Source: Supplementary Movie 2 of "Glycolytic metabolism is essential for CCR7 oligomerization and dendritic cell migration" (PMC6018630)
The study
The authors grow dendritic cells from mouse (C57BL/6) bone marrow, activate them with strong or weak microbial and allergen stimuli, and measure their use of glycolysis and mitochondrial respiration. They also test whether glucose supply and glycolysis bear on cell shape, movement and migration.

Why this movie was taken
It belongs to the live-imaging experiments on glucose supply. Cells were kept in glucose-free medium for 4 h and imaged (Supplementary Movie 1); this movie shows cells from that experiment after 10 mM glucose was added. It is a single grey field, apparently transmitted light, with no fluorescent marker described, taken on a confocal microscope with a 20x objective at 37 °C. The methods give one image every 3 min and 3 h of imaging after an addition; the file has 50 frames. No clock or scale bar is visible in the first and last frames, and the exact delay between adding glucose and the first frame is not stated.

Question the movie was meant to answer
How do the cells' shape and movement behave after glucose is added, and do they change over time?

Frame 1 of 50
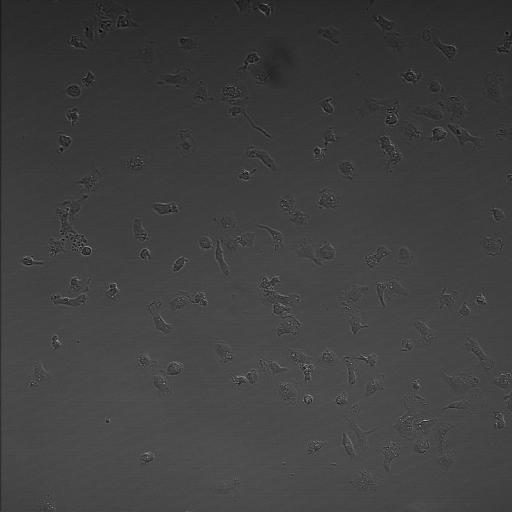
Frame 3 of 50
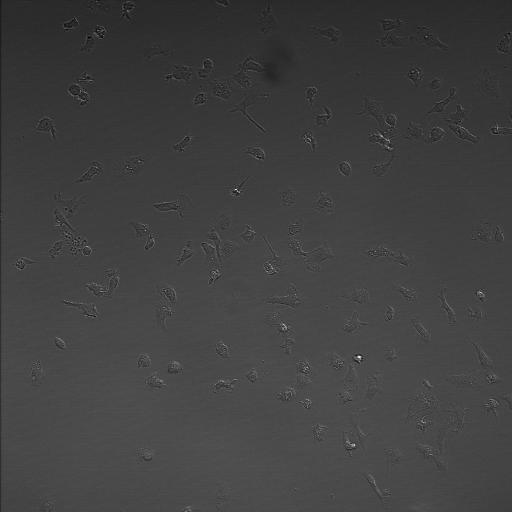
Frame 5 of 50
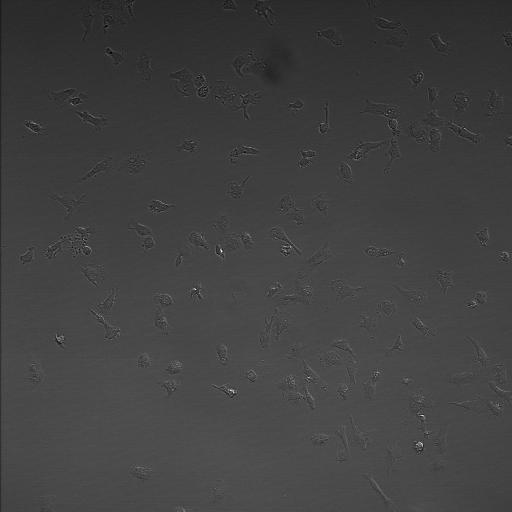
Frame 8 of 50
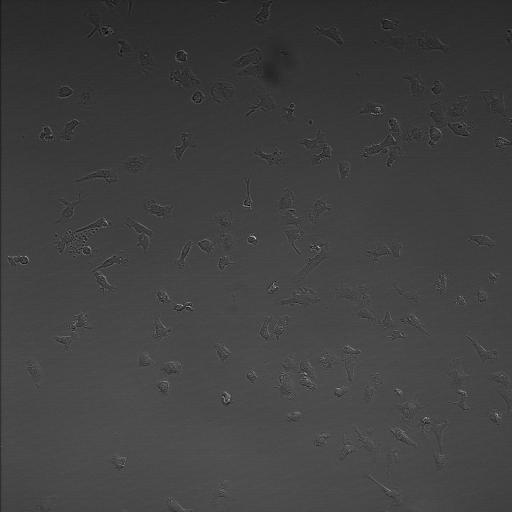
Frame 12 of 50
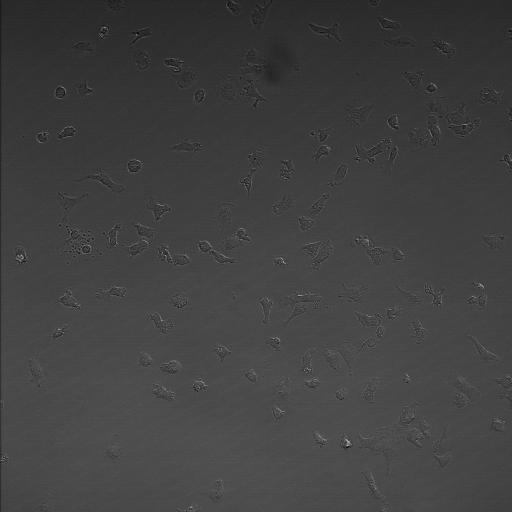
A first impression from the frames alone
A fixed set of sessile dendritic cells persists for the whole recording among fast crawlers. At least four cells in one small area can be found at almost the same position in nearly every sampled frame from 1 to 50. Other cells pass, touch and leave them. Their margins still ruffle and change outline, so they are alive and have active actin, yet they do not translocate. The set includes both broad flat cells and a small compact one, so spreading alone does not predict who stays. Nearby cells in the same glucose shift one to two body lengths within minutes. The notes call movement uneven but do not say that the sessile identity lasts about 147 min. Inference: there may be two stable states, such as a strongly adherent, macrophage-like or more mature cell against a weakly adherent crawler. If so, a population average of the glucose response mixes responders and non-responders.

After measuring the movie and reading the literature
Some dendritic cells stay put despite glucose
In one field, five of five picked dendritic cells stayed on the same spot for 50 frames after starved cells got glucose back, four of them where they already were before glucose, and they look like the slow end of a continuous range of movement, not a separate type.

What could not be tested comes first. There is one field, no cell marker, no mock addition and no movie with glucose throughout, so nothing here shows why a cell stays.

The observation itself holds. Five of five named cells remain on their sites through the 50 frames after glucose, with a detection there in 46 to 50 frames, while neighbours pass and leave. The field does not drift. Their outlines keep changing, so they are living cells, not debris.

How many cells behave this way is uncertain. Eighteen of 33 near-full-length tracks are confined, and about 11 of those are clearly a single cell by eye. A strict test passes only 5% of cells, while a looser site count gives 73. I claim no fraction.

The movement of individuals is persistent. Early and late spread correlate at 0.49 (n=83), or 0.67 in uncrowded tracks (n=50). Identical memoryless walkers are excluded, but walkers that remember their state for about an hour would give 10 to 14 of the confined cells. Slow switching is therefore a serious rival to lifelong identity.

The first reader asked whether the same cells were sessile before glucose. The glucose-free movie is the same field. Four of the five cells already sit on their sites through 38 to 40 of 40 frames; the fifth arrived during starvation. Across 99 tracked cells, low mobility before glucose predicts staying afterwards (-0.33), and more strongly in 74 uncrowded cells (-0.48). Thirteen of the 33 least mobile kept their site, against four of the 33 most mobile, yet ten of the least mobile mostly vacated theirs. Identity across the gap is inferred from position.

Two discrete states are not supported: net displacement has one broad peak in both movies. A hidden adherent type cannot be excluded, since GM-CSF cultures contain adherent macrophages. Ruffling in place after glucose is only suggested, by 11 of 15 cells (p=0.018), and the accompanying net-shift comparison has little power.

The paper partly shows this. Fig. 5b plots cells from near-zero displacement upward, but the text reports the group increase and pairs no cells. Fig. 6 and Supplementary Fig. 4 add no single-cell persistence. Lasting slow modes in this cell type are already published (PMC10110959).

What remains new is modest: in one field, mobility during starvation partly predicts who stays put after glucose. Nuclear tracking through the addition in several fields, then staining for F4/80, MHC II and podosomes, would decide it.

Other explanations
1. One population switching slowly, with slow spells of an hour or more: about 0.22. For: memory of 15-22 frames (45-66 min) yields 10-14 of 125 confined cells; 4 of 36 fast tracks became slow; switching is published. Against: first-to-last-third rank 0.53 (n=69), 0 of 7 slow tracks became fast, and rank carries across glucose. 
2. Two discrete types (adherent macrophage-like v crawler), the first reader's idea: about 0.18. For: GM-CSF cultures contain adherent macrophages. Against: one-component displacement in both movies; the compact cell settled during movie 1. Untested: no stain; tracks of fast cells break, which can hide a mixture. 
3. Memoryless identical walkers: below 0.02 (0.7-0.9 expected in 125 with 5-frame blocks, 18 tracked, about 11 clear by eye). 
4. Drift, debris or successive occupants: below 0.03 for the named cells; plausible for some of the 18 and many of the 73 sites. 
5. Held by neighbours or debris: possible in the crowded right side and for the compact cell beside blebbing debris; not for the left and oval cells. Crowding does not create the carry-over, which strengthens in uncrowded cells.

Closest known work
Nearest: PMC10110959 (opened). GM-CSF bone-marrow dendritic cells under gel confinement show slow-diffusive, slow-persistent and fast-persistent modes; the slow-diffusive mode is anti-persistent, self-transition predominates, and fractions of switching and non-switching cells are plotted. Same: lasting, anti-persistent slow cells in this cell type. Differs: no glucose change. Left as new: only the same-field comparison across glucose addition. 
PMC4491822 (opened): immature dendritic cells alternate slow and fast phases through front myosin IIA, in microchannels; differs in confinement and shorter time scale. 
PMC5842714 (opened): adherent macrophages and dendritic cells in GM-CSF cultures; no motility. 
PMC6018630 (source, opened): population effect of glucose. 
PMC4381583 (abstract only): glycolysis and cancer cell motility. 
No paper on individual dendritic cell persistence through glucose re-addition came up in the searches; open-access titles and abstracts only.

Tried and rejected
Two-component mixture on log net displacement: rejected by BIC at both windows in both movies. Drift and repeated frames: none. 73-site count as a cell fraction: rejected. '1 expected, 18 found' as proof of fixed individuals: withdrawn, because the null rises to 10-14 with longer blocks. The earlier set of 12 sites chosen as sessile in both movies: dropped as circular and replaced by matching not selected on movie-1 mobility. Object areas: discarded, masks merged neighbours. Micron conversion: no pixel size given. Roundness in movie 1: not measured, since focus drifts there.

